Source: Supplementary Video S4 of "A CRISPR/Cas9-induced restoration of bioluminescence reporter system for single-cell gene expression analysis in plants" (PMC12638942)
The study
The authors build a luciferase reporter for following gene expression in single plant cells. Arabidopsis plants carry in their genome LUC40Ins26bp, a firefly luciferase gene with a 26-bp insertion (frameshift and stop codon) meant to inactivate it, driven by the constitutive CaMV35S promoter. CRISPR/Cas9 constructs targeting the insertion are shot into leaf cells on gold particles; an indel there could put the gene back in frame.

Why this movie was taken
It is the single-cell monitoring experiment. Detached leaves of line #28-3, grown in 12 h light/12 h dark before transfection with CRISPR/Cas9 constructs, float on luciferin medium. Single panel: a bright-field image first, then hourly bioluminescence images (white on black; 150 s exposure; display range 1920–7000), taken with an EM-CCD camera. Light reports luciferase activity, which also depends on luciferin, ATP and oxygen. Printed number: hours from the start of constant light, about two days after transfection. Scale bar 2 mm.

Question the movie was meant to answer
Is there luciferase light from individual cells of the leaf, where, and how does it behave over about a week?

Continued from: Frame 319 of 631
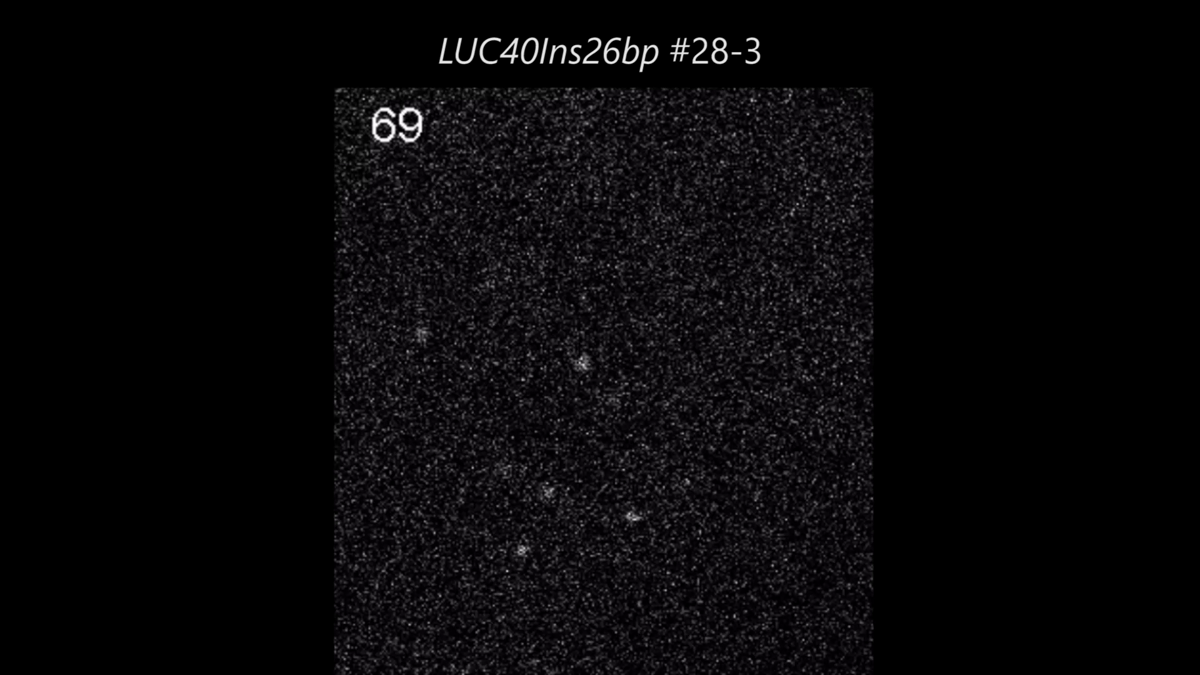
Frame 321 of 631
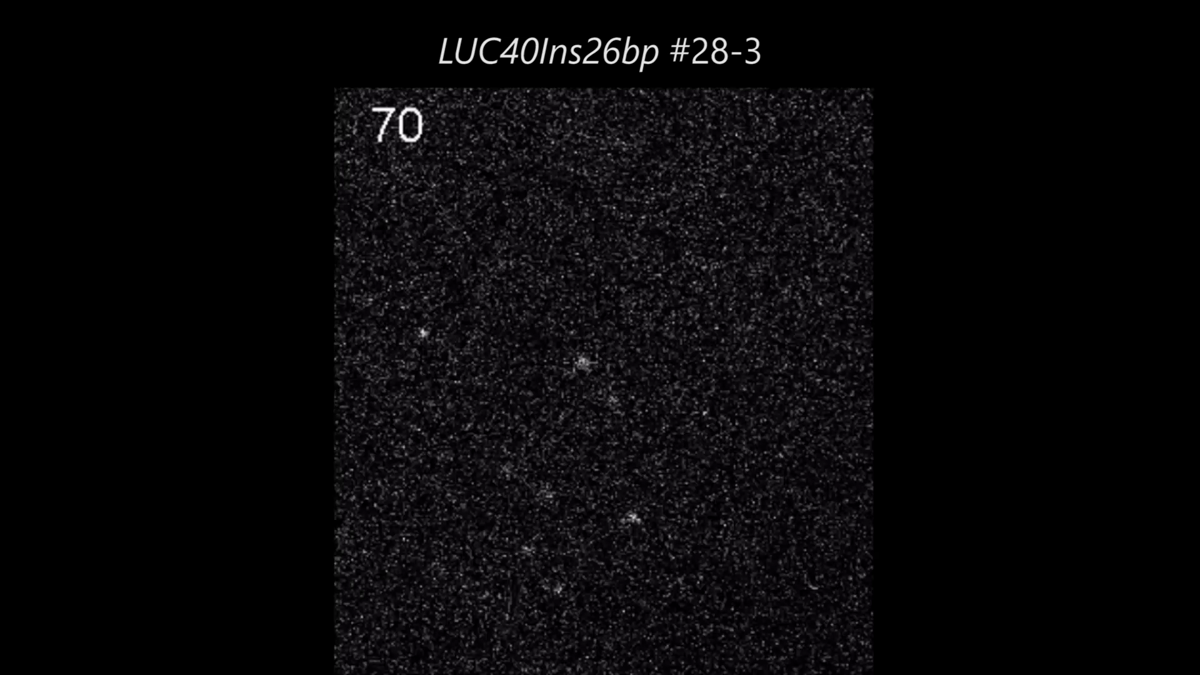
The edited cells show no clear change of state in this hour. The central cell that had been climbing keeps its light at 70 h, as does the lower source farthest from the edge cell, which fits a pool of active luciferase that persists from one sample to the next. The central neighbour remains just detectable, so its decline has not ended in complete loss of expression.

The edge cell looks sharper and the lower cell between the two groups of emitters looks weaker, but with few photons per 150 s exposure neither counts as a real rise or fall.

The compact spot below the group, which needed to recur, returns only weakly and slightly displaced, while the other cells have not moved. This makes a weak emitter a little more plausible but does not settle it. Another faint spot farther below appears at 70 h; a late-expressing edited cell is possible, but so is noise. The rest of the leaf still shows no glow of its own, as expected if the unedited reporter remains out of frame.

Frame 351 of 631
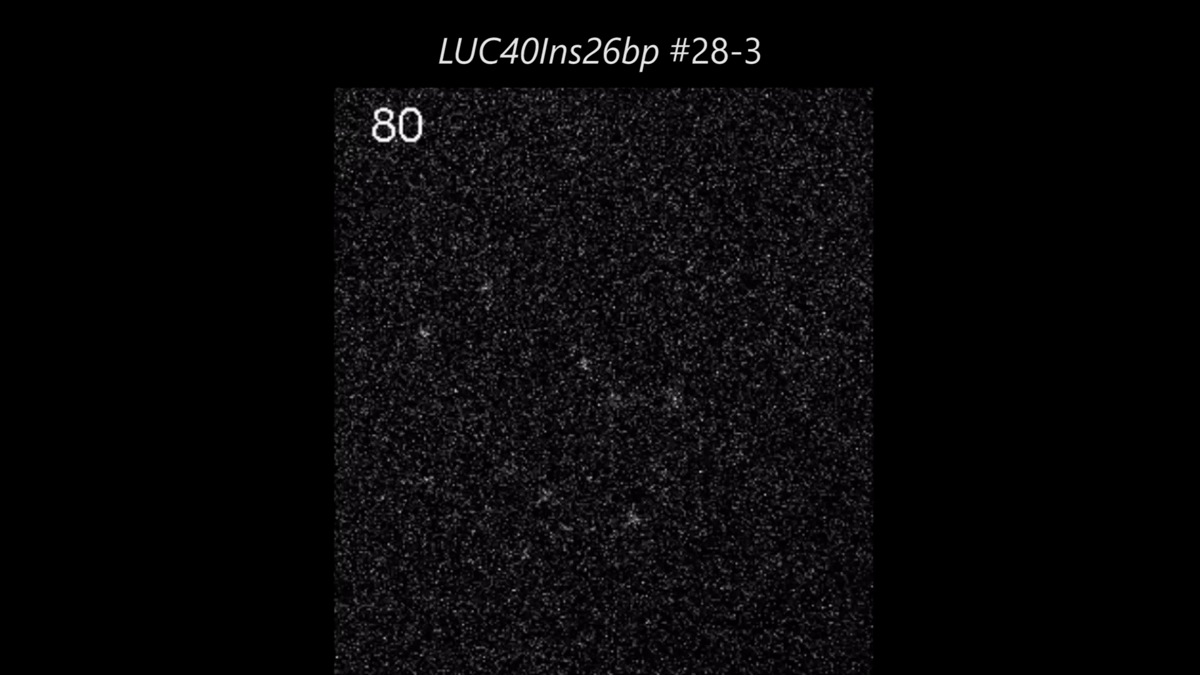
Edited cells keep moving between detectable and undetectable luciferase output, and the cell beyond the central pair is re-emerging. It shows no light at 70 to 73 h, hints at 75 and 78 h and is distinct by 80 h, so its edited gene probably remained usable through the dark spell. The cell between the centre and the edge may be reviving too, appearing at 73 h and again weakly at 80 h.

The central cell that had climbed does not hold its peak: it weakens by 75 to 76 h, is lost at 78 h and is faint again at 80 h. The edge cell is strongest at 75 to 76 h, so these two again differ in timing. Changing enzyme turnover or ATP could explain this; a clock contribution remains unproven.

The compact spot below the group is weakly present through most of the interval and strongest at 77 to 79 h. After more than 60 h of darkness at that place, such persistence makes it a second late-starting edited cell, after the third lower cell, which also stays lit. The spot farther below does not return, so it was probably noise.

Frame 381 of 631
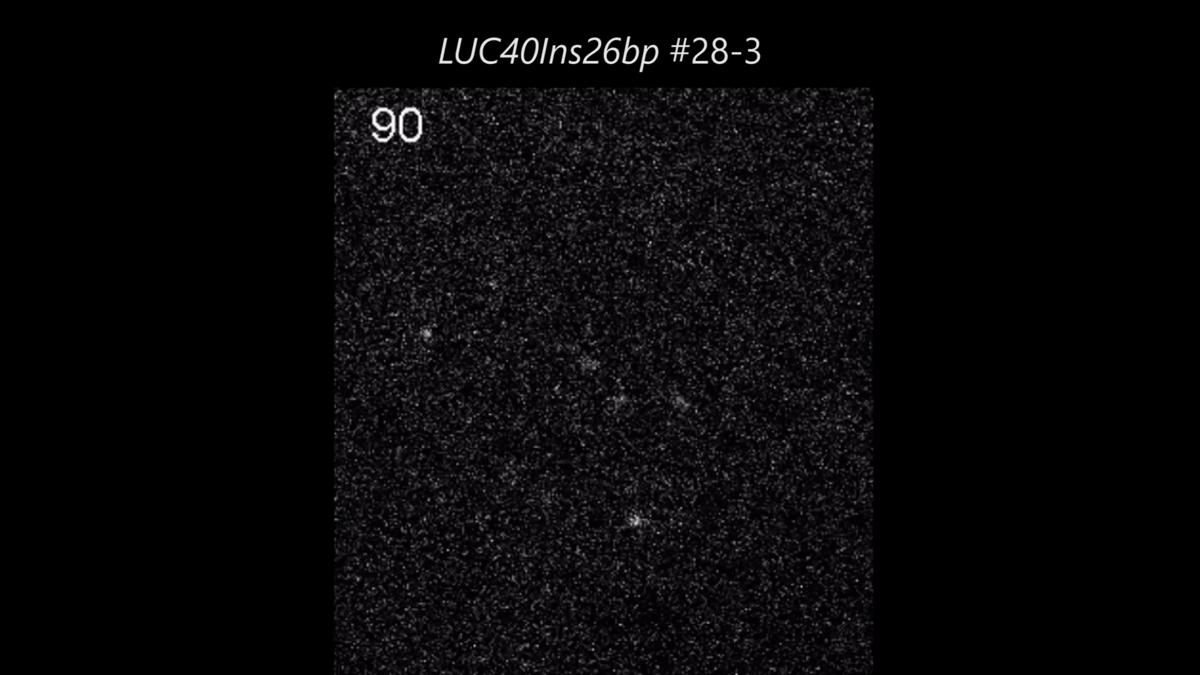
The edited cells still keep individual schedules, and the lower cell farthest from the edge cell is making the clearest, most sustained gain in luciferase output. It is weak at 81 to 82 h, brightens by 84 h and stays strong through 90 h, so its enzyme supply or ATP has probably increased. Its neighbour, the next lower cell, does the opposite: visible through 86 h, it weakens at 88 h and is lost by 90 h. Luciferin exhaustion across the leaf therefore remains unlikely.

The cell between the centre and the edge is reviving, as the weak light at 80 h hinted. Dark from 82 to 84 h, it returns at 86 h and stays weakly visible to 90 h. The edge cell and central neighbour persist, while the other two central cells flicker near the noise.

The farthest lower cell was also strong at 53 to 60 h, about 30 h earlier, but its partial recovery near 69 h leaves a circadian rhythm unproven. The weak cell below the group dims to about half its earlier output and is hard to see in any one image, yet light still accumulates at its place over the whole interval, so it is fainter rather than gone.

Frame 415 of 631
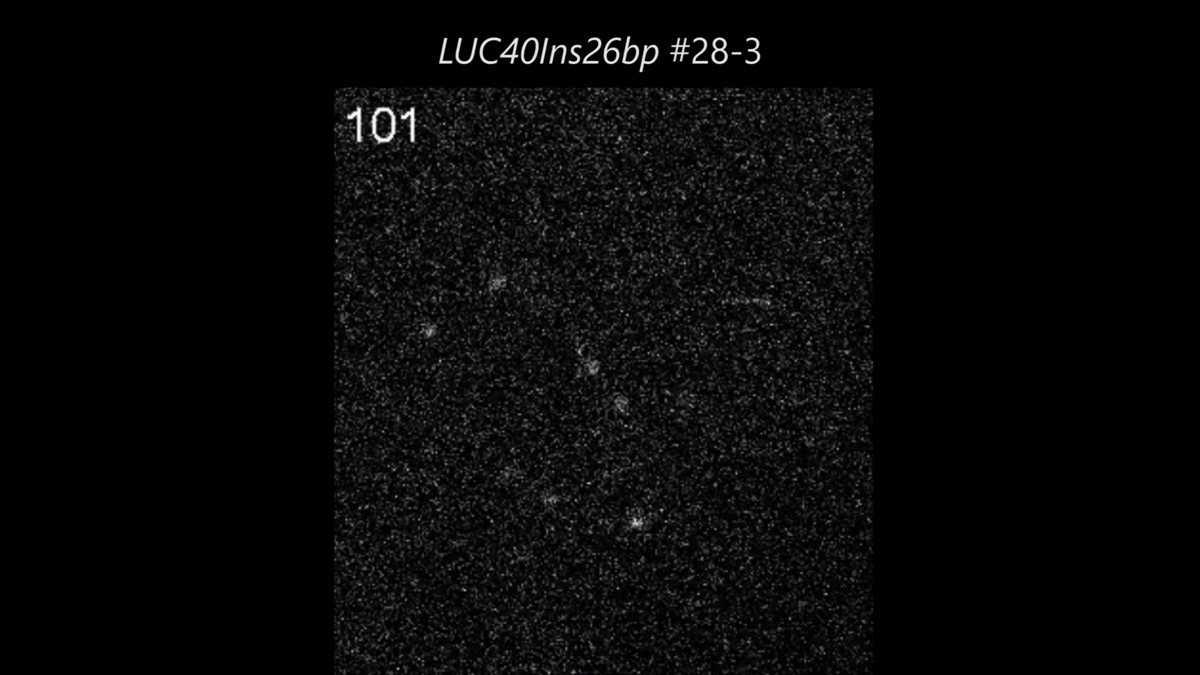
The edited cells are rebalancing again, and the clearest rise is in the cell between the centre and the blade edge. It is faint from 90 to 95 h, distinct by 98 h and still visible at 101 h, so active luciferase has probably built up there. The edge cell reaches its strongest output so far at 95 to 99 h and then eases back. The cell beyond the central pair moves differently: it peaks near 95 h, fades by 98 h and is almost lost at 101 h. Local changes in enzyme turnover or ATP still fit better than a shared luciferin limit.

The lower cell farthest from the edge cell ends its sustained high phase, weakening from 96 to 99 h, then returns at 101 h. Its neighbour, lost at 90 h, is detectable again at 99 and 101 h and therefore probably survived. The weak cell below the group recurs at 92, 94 and 95 h, so it too is still emitting.

The thin streak at 101 h is probably a cosmic-ray hit rather than newly edited cells. No common rhythm is evident.

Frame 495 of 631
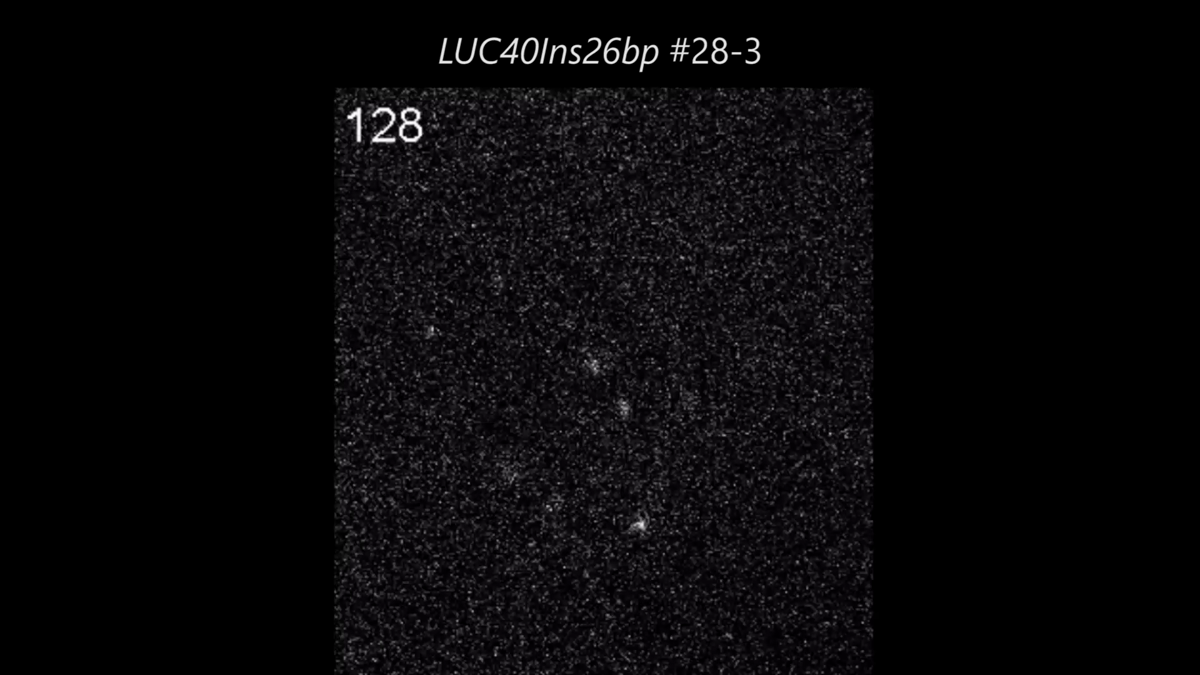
The edited cells pass through a shallow trough that most of them share and then partly recover, so the reporter is still usable more than five days into constant light. Their combined light falls by about a third between 101 and 119 h and rises again from 124 h. The lower cell farthest from the edge cell is strong at 110 h, falls to less than half by 119 h and is bright again by 123 to 128 h. The next lower cell and the third one also weaken together. The central cell nearer the edge cell lags: brightest near 103 h, it reaches its low only at 122 to 126 h, then returns clearly at 127 to 128 h. The other central cell brightens at the same time.

A common dip in ATP, or partly aligned clock phases, could contribute. Light returned without any visible resupply, so luciferin had not simply run out.

The cell between centre and edge loses its 101 h gain by 106 h and stays faint, and the cell beyond the pair is weak or lost for most of the interval. The edge cell persists, with its own peak at 120 h. The weak cell below the group is clearest from 105 to 110 h. One partly shared trough does not establish a circadian rhythm.

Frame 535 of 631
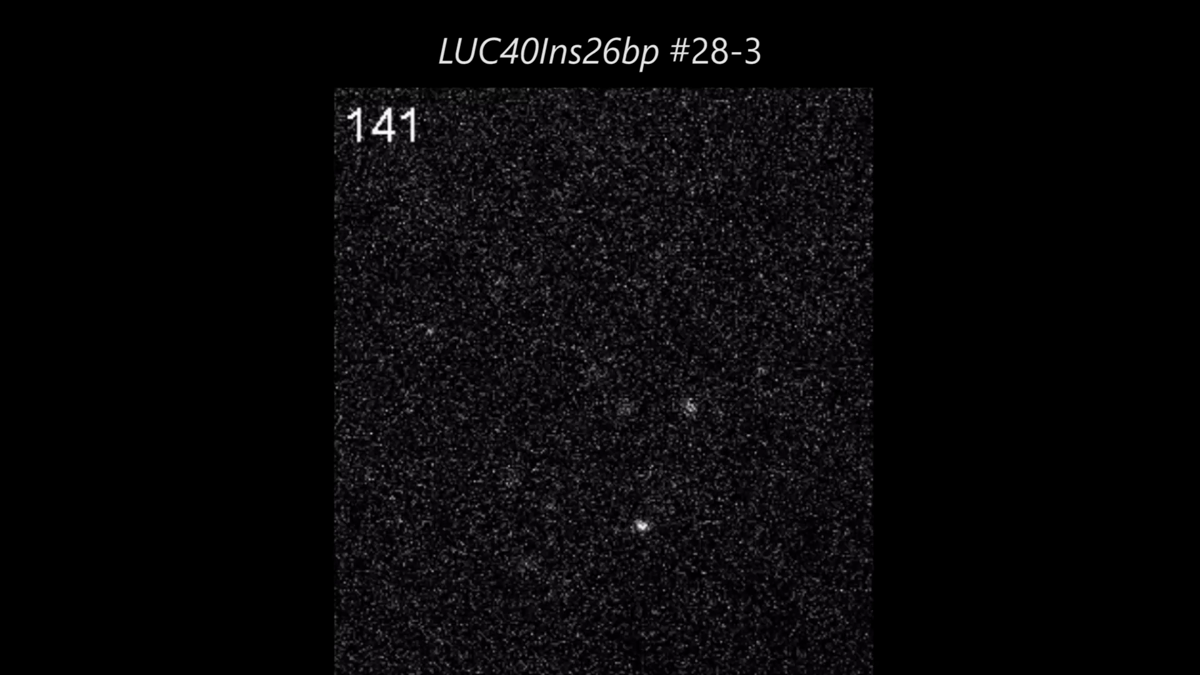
The edited cells are shifting output between them again: both central cells lose luciferase light while the cell beyond them gains it. The central cell nearer the edge cell dims from 128 to 132 h and is barely above the noise by 139 to 141 h. The other central cell declines less. The cell beyond them stays faint through 136 h, then brightens at 139 h and is clearest at 141 h, so luciferin still reaches this part of the leaf. In the fading cells, turnover of active luciferase probably outpaces its replacement, or ATP has fallen.

The lower cell farthest from the edge cell remains strong apart from a brief dip at 136 h. This high phase, under way since 123 h, has lasted about 18 h, which a simple, symmetric 24-h rhythm would not predict.

The cell between centre and edge flares only at 139 h. The weak source below the group recurs at 130 and 134 h, further supporting a dim, surviving edited cell.

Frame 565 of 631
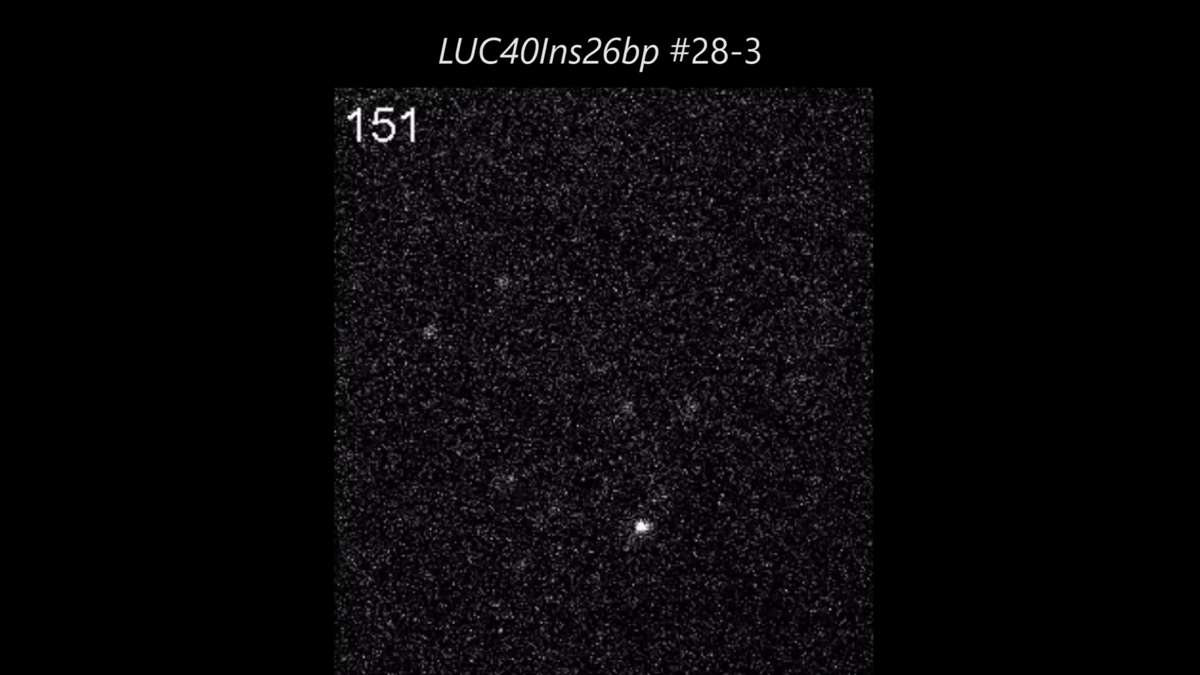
The lower cell farthest from the edge cell now dominates the leaf's luciferase output, while the cell between the centre and the edge begins a more sustained recovery. The lower cell dips at 144 h, then climbs to its brightest of this interval at 150 to 151 h, so this long-lived cell still makes or retains active enzyme and has ATP. Its high phase has now run about 28 h with only short dips, longer than a full circadian cycle, so slow accumulation of luciferase explains it better than a 24-h rhythm.

The cell between centre and edge, which only flared at 139 h, is distinct at 144 h and recurs through 151 h beside the persistent edge cell. Meanwhile the cell beyond the central pair gradually loses its 141 h gain. The remaining visible central cell revives at 143 to 144 h and then weakens, while its partner nearer the edge stays lost in the noise. These opposite courses again point to control within each cell. The brief streak at 143 h is probably a cosmic-ray hit.

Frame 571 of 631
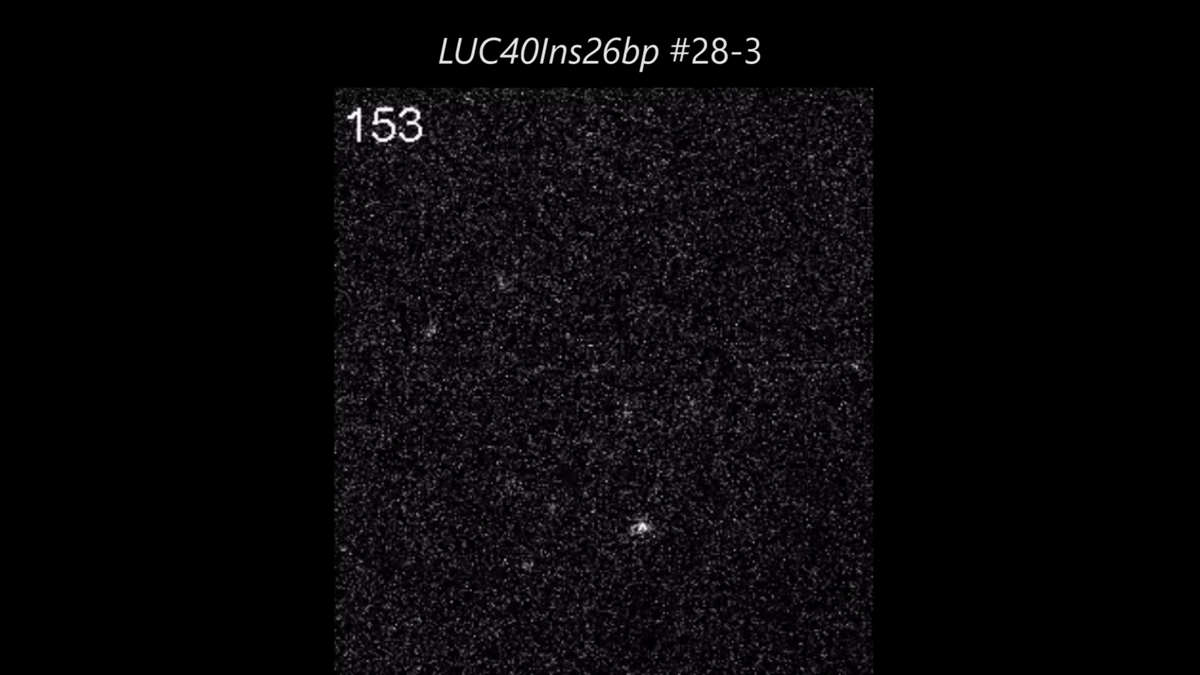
The edited cells show no clear change of state over these two hours. The lower cell farthest from the edge cell is dimmer at 152 and 153 h than at its 151 h peak, but it still outshines every other cell. The drop resembles its earlier brief dips, so it could reflect photon noise, a small fall in ATP or some loss of active luciferase, and it does not yet mark the end of the high phase.

The cell between the centre and the edge stays faintly detectable in all three images, which supports a sustained recovery of its luciferase output rather than another flare. The edge cell also persists, weaker at 153 h. The remaining central cell and the cell beyond it hover near the noise, so neither shows a trend. The weak source below the group is discernible again at 153 h, as expected if this dim edited cell is still alive. The rest of the leaf shows no glow of its own.

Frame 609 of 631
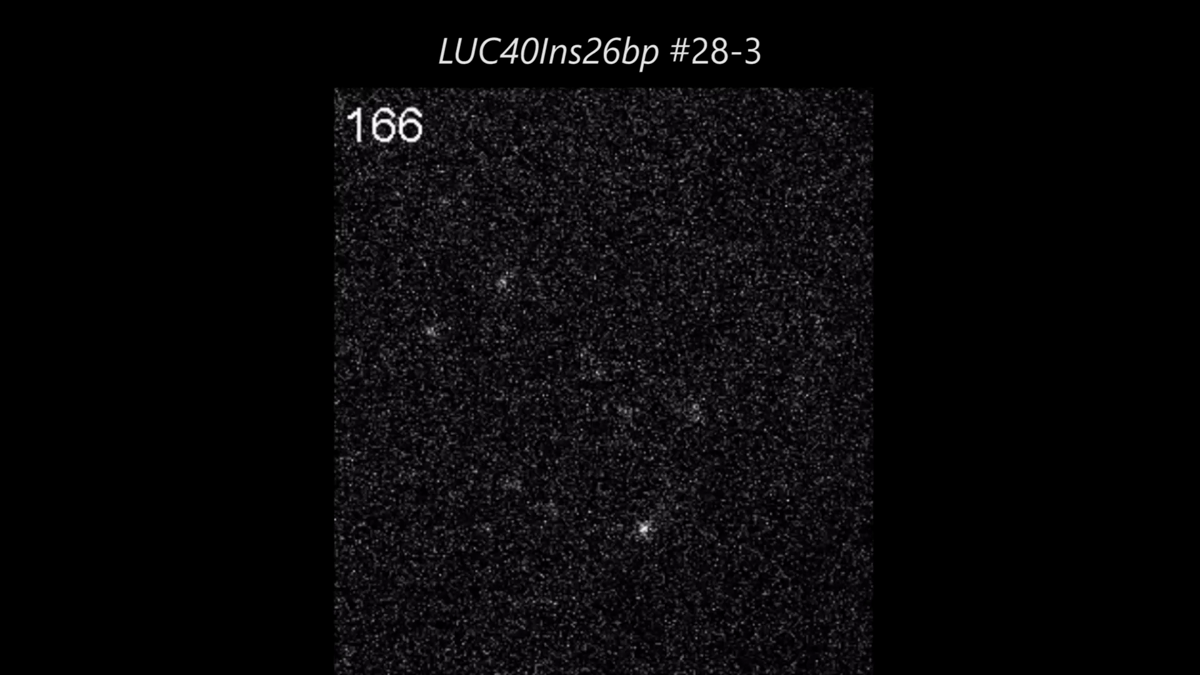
The central cell nearer the edge cell regains luciferase output after more than ten hours in the noise, so the edited cell did not die. It is faint at 155 h, clear at 158 h, brightest at 159 h, then weaker through 162 to 166 h. This rise and fall over several hours fits a temporary gain in active enzyme or ATP, followed by turnover outpacing replacement.

The cell between the centre and the edge keeps its sustained recovery, becoming more distinct from 162 to 166 h as that central cell fades. The edge cell does the reverse, weakening at 162 to 164 h and returning by 166 h, so luciferin supply across the leaf is still not the limit.

The lower cell farthest from the edge cell remains the strongest emitter, about 43 h into its high phase, though below its 155 h level. The cell beyond the centre reappears at 166 h, but this needs to persist. Even after a week, cell-specific changes are clearer than any common rhythm.

